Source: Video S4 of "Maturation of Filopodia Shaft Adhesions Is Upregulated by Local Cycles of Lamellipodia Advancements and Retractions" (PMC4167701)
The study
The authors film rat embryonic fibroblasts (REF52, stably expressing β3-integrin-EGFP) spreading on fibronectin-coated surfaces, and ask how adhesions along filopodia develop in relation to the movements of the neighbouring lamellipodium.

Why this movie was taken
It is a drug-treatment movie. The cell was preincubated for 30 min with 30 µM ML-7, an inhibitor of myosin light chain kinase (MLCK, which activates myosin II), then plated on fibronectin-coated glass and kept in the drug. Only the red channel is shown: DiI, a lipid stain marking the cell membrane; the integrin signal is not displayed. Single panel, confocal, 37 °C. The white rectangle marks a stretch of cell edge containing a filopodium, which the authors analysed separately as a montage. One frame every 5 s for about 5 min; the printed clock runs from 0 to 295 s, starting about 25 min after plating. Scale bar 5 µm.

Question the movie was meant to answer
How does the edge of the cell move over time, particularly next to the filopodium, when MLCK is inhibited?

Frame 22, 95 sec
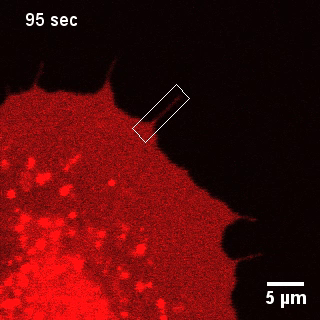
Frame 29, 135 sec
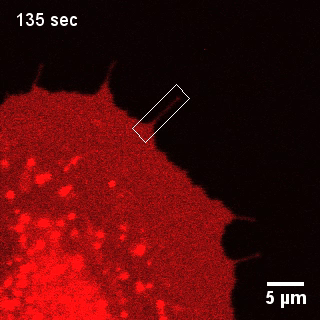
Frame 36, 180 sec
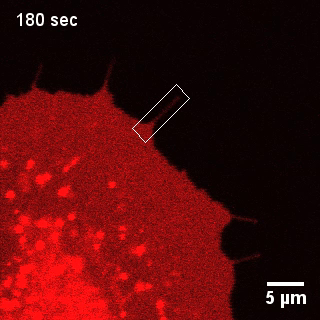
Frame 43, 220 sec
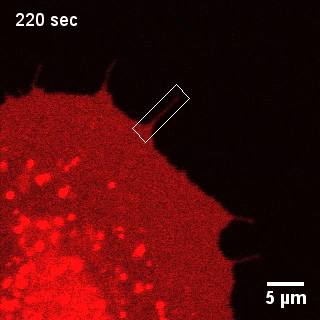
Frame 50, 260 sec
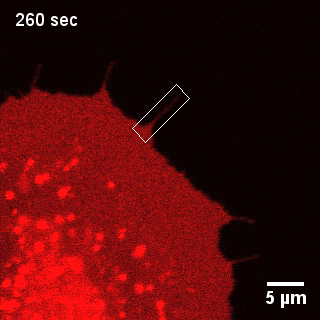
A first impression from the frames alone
The sheet climbs the same filopodial shaft twice, about 2.5 min apart, while the broad edge does not cycle. Frames: the membrane at this base forms a sharp cusp around 60-80 s (about 0.6 µm), slips back by about 135-180 s, then makes a smaller advance around 220 s that subsides by 260 s. Known from the companion untreated movie (Video S3): the edge there repeats every two to four minutes. Inference: a protrusion-retraction oscillator with near-normal timing may survive MLCK inhibition with reduced amplitude and only where a shaft guides the sheet. In that case MLCK would set the amplitude or spatial spread of cycling more than its period. Two excursions do not establish a period, and the second is near the reading limit. A passive membrane web redrawn by tension would look similar.

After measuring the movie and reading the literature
Two edge bumps at one filopodium, no rhythm
In one fibroblast treated with a drug that blocks myosin activation, the cell sheet moved out and back twice at the base of one finger-like protrusion, by about half and then a quarter of a micrometre, but two events at one of five such protrusions do not show that a rhythm survives.

First, what counts against the idea: no second ML-7 movie, no actin or force marker and only one interval exist here. Both excursions occur at one of five shafts in one cell, so a surviving oscillator cannot be tested, and where timing could be tested it did not help.

The observation itself holds. At the upper right-flank filopodium the sheet front moves out about 0.4 µm on average, up to 0.75 µm, at 65-100 s, then slips back past its start by 160 s. A smaller advance of about 0.25 µm, two pixels, follows at 200-230 s and is gone by 240 s. Drift, sharpness and background are steady across both. Measured identically, 51 shaft-free positions never exceed 0.19 µm. Smoothed contour traces make the second bump look ordinary, and one raw contour-normal value at the free edge reaches 0.26 µm, so it stays near the reading limit.

Location is the more interesting part. The authors' boxed shaft also shows a 0.22 µm bump near 200 s, the top right one 0.12 µm, the other two essentially none. Excursions thus favour some shafts, while the broad edge only retreats, with no shared timing between its segments.

The shape changes show what moved, though not why. In the first event the cusp closes from 119° to 75°; area within 1.5 µm rises, but within 2.5 µm is flat and within 4 µm falls. The tip goes out as the flanks withdraw. In the second, area does not rise and the cusp stays sharp afterwards, so its shape does not cycle. A web drawn along an anchored shaft, a lobe sliding to the shaft from 1.9 µm away, or local actin pushing would fit; none is tested.

The timing claim fails on its reference. Untreated REF52 edges cycle every 66±41 s in the paper, and at about 100±52 s in my measurement of S3, not every two to four minutes. A single gap of about 130 s lies within those spreads and decides nothing. Peaks elsewhere seemed to cluster near the two times (7 of 11), but the formal synchrony test is negative (p=0.99).

The paper plots only the boxed filopodium (Fig. 4A) and reports loss of cycling, which the broad edge bears out. Edge retraction organised at filopodial bases (PMC2910478) and bulges that relax without an oscillator (PMC9033267) are known. What remains new is modest: small shaft-base excursions in one ML-7 cell. An oscillator with preserved period is not supported.

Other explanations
A. Tension-drawn web on an anchored shaft (about 40%, within the best explanation). FOR: tip nearly fixed after 30 s; flanks withdraw as the cusp sharpens; shaft-favoured. AGAINST: shaft-curvature readings too noisy; no force measurement.

B. Sideways-moving edge bulge reaching the shaft (about 35%, within the best explanation, first event only). FOR: excess shifts from 1.9 to 0 µm in about 40 s. AGAINST: intermediate positions weakly filled; a weaker bulge lies on the other side; does not explain why shafts are favoured or the second event.

C. Oscillator surviving MLCK inhibition with near-normal timing (about 8%). FOR: two real outward movements about 130 s apart; a late bump at the boxed shaft within about 20 s of the second; 7 of 11 contour peaks away from this shaft fall in the two time windows against 2.9 expected, windows chosen afterwards. AGAINST: formal synchrony test negative (p=0.99) and two-window contrast zero (p=0.51); one interval only; 1 of 5 shafts has both; no area gain in the second. The paper's untreated period is 66±41 s, not 2-4 min. A 130-s interval is inside the broad spread of both that and my S3 value (100±52 s), so timing neither supports nor excludes it.

D. Incomplete ML-7 block with rare residual contractions (about 12%). FOR: one dose, no myosin readout. AGAINST: no broad retraction phases.

E. Imaging artefact (under 5%). Drift, sharpness and background are steady across both bumps.

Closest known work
PMC4167701 (source; opened): nearest. Same drug and cell; reports loss of cycling in the boxed region; does not mention residual shaft-base excursions.
PMC2910478 (opened, passages): lamellipodium edge retracts toward filopodial bases while filopodia persist. Differs: migrating cells, minutes scale, no ML-7 in passages read.
PMC9033267 (opened, passages): leading-edge bulges arise and relax without an oscillator, and apparent oscillations in kymographs can mislead. Differs: HL-60 cells, about 100-fold faster, advancing edge.
PMC3396643 (opened, passages): blebbistatin turns lamellipodia into unattached ruffles; REF52 cells included; no cusp excursions in passages read.
PMC6689027 (abstract opening only): myosin IIA and filopodium adhesion under pulling.
Giannone et al. 2004: not opened; known here through Fig. S2D and the source's citation.
Left as new: small (0.25-0.5 µm) excursions at filopodium bases in one ML-7 cell, larger than at its free edge.

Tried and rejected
My first reading, that the second bump equals ordinary edge wobble, rested on smoothed contour-normal traces; a matched raw estimator contradicts it and I withdrew it. Also rejected: drift, focus and background change; threshold choice; bleaching; edge-wide synchrony; net area growth at 2.5 and 4 µm; shaft curvature as a tension readout (too noisy); 'two to four minutes' as reference period. Peak finding does recover the obvious S3 cycles (mean prominence 1.44 µm).

